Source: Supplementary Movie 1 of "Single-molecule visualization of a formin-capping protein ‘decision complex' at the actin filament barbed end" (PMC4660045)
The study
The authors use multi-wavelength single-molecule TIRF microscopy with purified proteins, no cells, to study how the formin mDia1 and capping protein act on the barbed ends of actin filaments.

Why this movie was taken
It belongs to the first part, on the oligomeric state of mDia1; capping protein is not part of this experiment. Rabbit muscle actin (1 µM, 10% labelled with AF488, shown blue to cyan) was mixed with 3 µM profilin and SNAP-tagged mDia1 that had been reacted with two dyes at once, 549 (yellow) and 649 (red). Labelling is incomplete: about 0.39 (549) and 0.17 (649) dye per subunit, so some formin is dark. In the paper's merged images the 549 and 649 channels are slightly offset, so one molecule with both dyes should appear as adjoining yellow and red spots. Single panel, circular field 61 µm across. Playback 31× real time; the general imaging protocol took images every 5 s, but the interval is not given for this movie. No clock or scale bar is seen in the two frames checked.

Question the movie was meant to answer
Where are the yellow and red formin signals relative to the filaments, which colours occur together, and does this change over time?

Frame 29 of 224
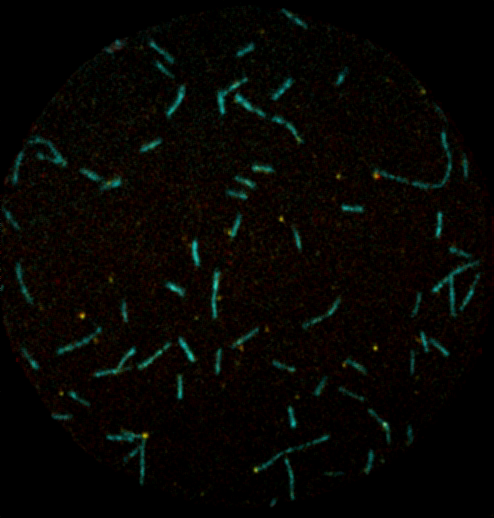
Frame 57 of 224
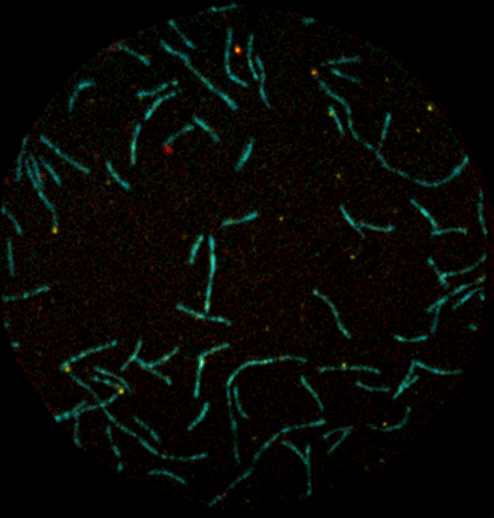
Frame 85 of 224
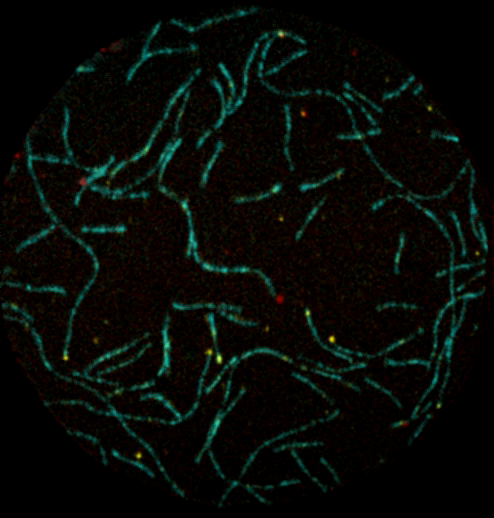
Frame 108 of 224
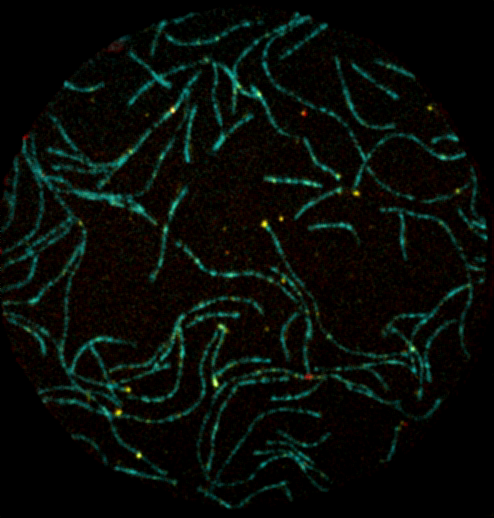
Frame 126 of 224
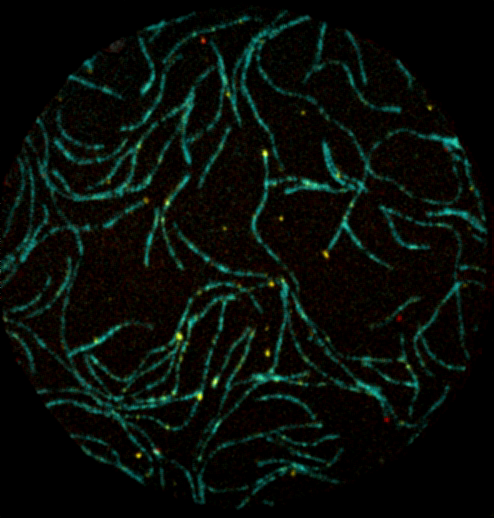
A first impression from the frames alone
The mix of 549-only, 649-only and two-dye tips may itself distinguish dimer from tetramer. Seen: my notes describe roughly ten or more 549-only tips, about five 649-only tips and two or three two-dye tips; this is an informal tally that may count some tips twice. Calculated from the stated labelling (0.39 and 0.17 per subunit): among visible random dimers about 61% should be 549-only, 22% 649-only and 16% two-dye. Visible tetramers would be about 45%, 10% and 44%, and monomers would give no two-dye tips. The tally looks dimer-like, so the movie may constrain an upper size as well as the minimum of two subunits that I reported. The sample is small, and bleaching or missed dim 649 would bias it toward fewer two-dye tips.

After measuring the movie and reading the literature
Dye mix on growing tips fits formin dimers
Only about 4 of 29 labelled growing filament tips carried both formin colours, which fits two formin subunits per tip and argues against four but cannot separate two from three, and the paper already reports this test with 107 tips.

Formins ride the growing end of an actin filament. Each mDia1 subunit here could carry a yellow dye (549), a red dye (649) or none, so the colours on a tip hint at how many subunits sit there. The first reader tallied about ten yellow-only, five red-only and two or three two-dye tips and proposed that the mix also sets an upper limit on size.

What could not be tested comes first. No other movie has two-dye formin. Movie 2, the single-dye preparation, is no control because its red channel appears not to be displayed. Bleaching and labelling yield on these tips were not measured, scoring was not blind, and broken tracks were joined by eye.

The observation holds. One tracking rule applied to both dyes gave 47 moving fragments: 31 yellow-only, 8 red-only and 8 two-dye. Joining fragments of the same tip gives about 20 (15-22), 5 and 4, so two-dye tips are about 4 of 29, one of them with weak yellow. Yellow-only fragments show red at 0.2-0.43 of yellow, two-dye fragments at 0.7-2.5, so the classes separate.

The interpretation is half right. Random dimers predict 61/22/16%, close to the count (p 0.70). Tetramers fit poorly (p 0.005; 340:1 against). Trimers are not rejected (p 0.11; 8:1 against), and with 29 tips a true dimer would give a convincing ratio over trimer only a quarter of the time. Two or more two-dye tips scored wrongly would remove the preference, and losing 30% of the red and 15% of the yellow dye leaves 1.6:1 over trimer. If labelling is not trusted, two, three and four subunits fit the paper's pooled data equally. So the movie argues for more than one subunit and against four; it does not by itself establish two.

The idea is not new. Figure 2b makes this comparison on 107 tips and the text concludes dimer. The nearest independent result, PMC4660058, finds mostly one- or two-step bleaching of mDia1.

One side result remains. The red-only reference values plotted for trimer and tetramer (about 0.096 and 0.040) do not follow from the stated labelling, which gives 0.155 and 0.105. With exact values the paper's counts favour dimer over trimer about 5:1, and dimer itself fits only marginally (p 0.05). These values were read from a figure and an undescribed correction is possible. Prior biochemistry still makes the dimer much the most likely state. Counting bleaching steps on the same tips, with labelling calibrated molecule by molecule, would settle it.

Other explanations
1. Trimer or mixed sizes (about 0.03): not excluded here (p 0.11, ratio 8). In simulations with 29 tips, true dimers reach a ratio above 20 over trimer in only 25% and point the wrong way in 16%. With the paper's 107 tips and exact fractions the ratio is about 5, and trimer is slightly better if 10% of 649 and 5% of 549 are missed. With labelling free, n=2, 3 and 4 fit equally (LL about -110.8).
2. Tetramer (about 0.01): disfavoured here 340:1, or 11:1 with heavy dye loss.
3. Monomer: two-dye tips exclude it as sole species, unless two monomers share an end or the colours are coincident. Persistent joint movement over tens of frames argues against coincidence.
4. Bleed-through making false two-dye tips: argued against by the separate ratio ranges (0.2-0.43 against 0.7-2.5), but without a valid single-dye control.
5. Bleaching or missed dim dye hiding two-dye tips: not measured here. The paper's bleaching control used 549-mDia1 and 649-CP, not 649-mDia1.

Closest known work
PMC4660045 (opened; source, nearest): same movie, same test, same conclusion, N=107. Left as new: only likelihood sizes, sensitivity to missed dye, and the mismatch in two plotted reference values. PMC4660058 (opened, passages around 'dimer'; its supplement not opened): one- and two-step bleaching of SNAP-mDia1 spots, consistent with a dimer; different method, not elongating tips of this assay. PMC2948019 (abstract opening only): autoinhibited mDia1 fragments crystallise as a 4 FH2 + 4 DID tetramer; not growing tips. PMC10257147 and PMC9858377 (search openings only): labelling yield limits oligomer counting in general.

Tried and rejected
First red-channel trackers: dominated by actin speckles and missed dim red tips. Channel-offset test: cross-correlation peaks near zero, so offset was not used as a criterion. Movie 2 as negative control: first seemed clean (191 spots, G/R at least 1.00), then rejected because no 649 signal is displayed. My earlier estimate of about 15 yellow-only tips was replaced by about 20 after the uniform merge. R27 (orange, largely immobile) and R41 (field edge, beside a separate yellow spot) were not counted. Refitting labelling to the plotted trimer and tetramer points needs 549 labelling of 0.49 and 0.53. Extinction coefficients in Methods look exchanged between dyes (recalled, not checked); exchanging them predicts dimer 0.79/0.06/0.14, which the data contradict.

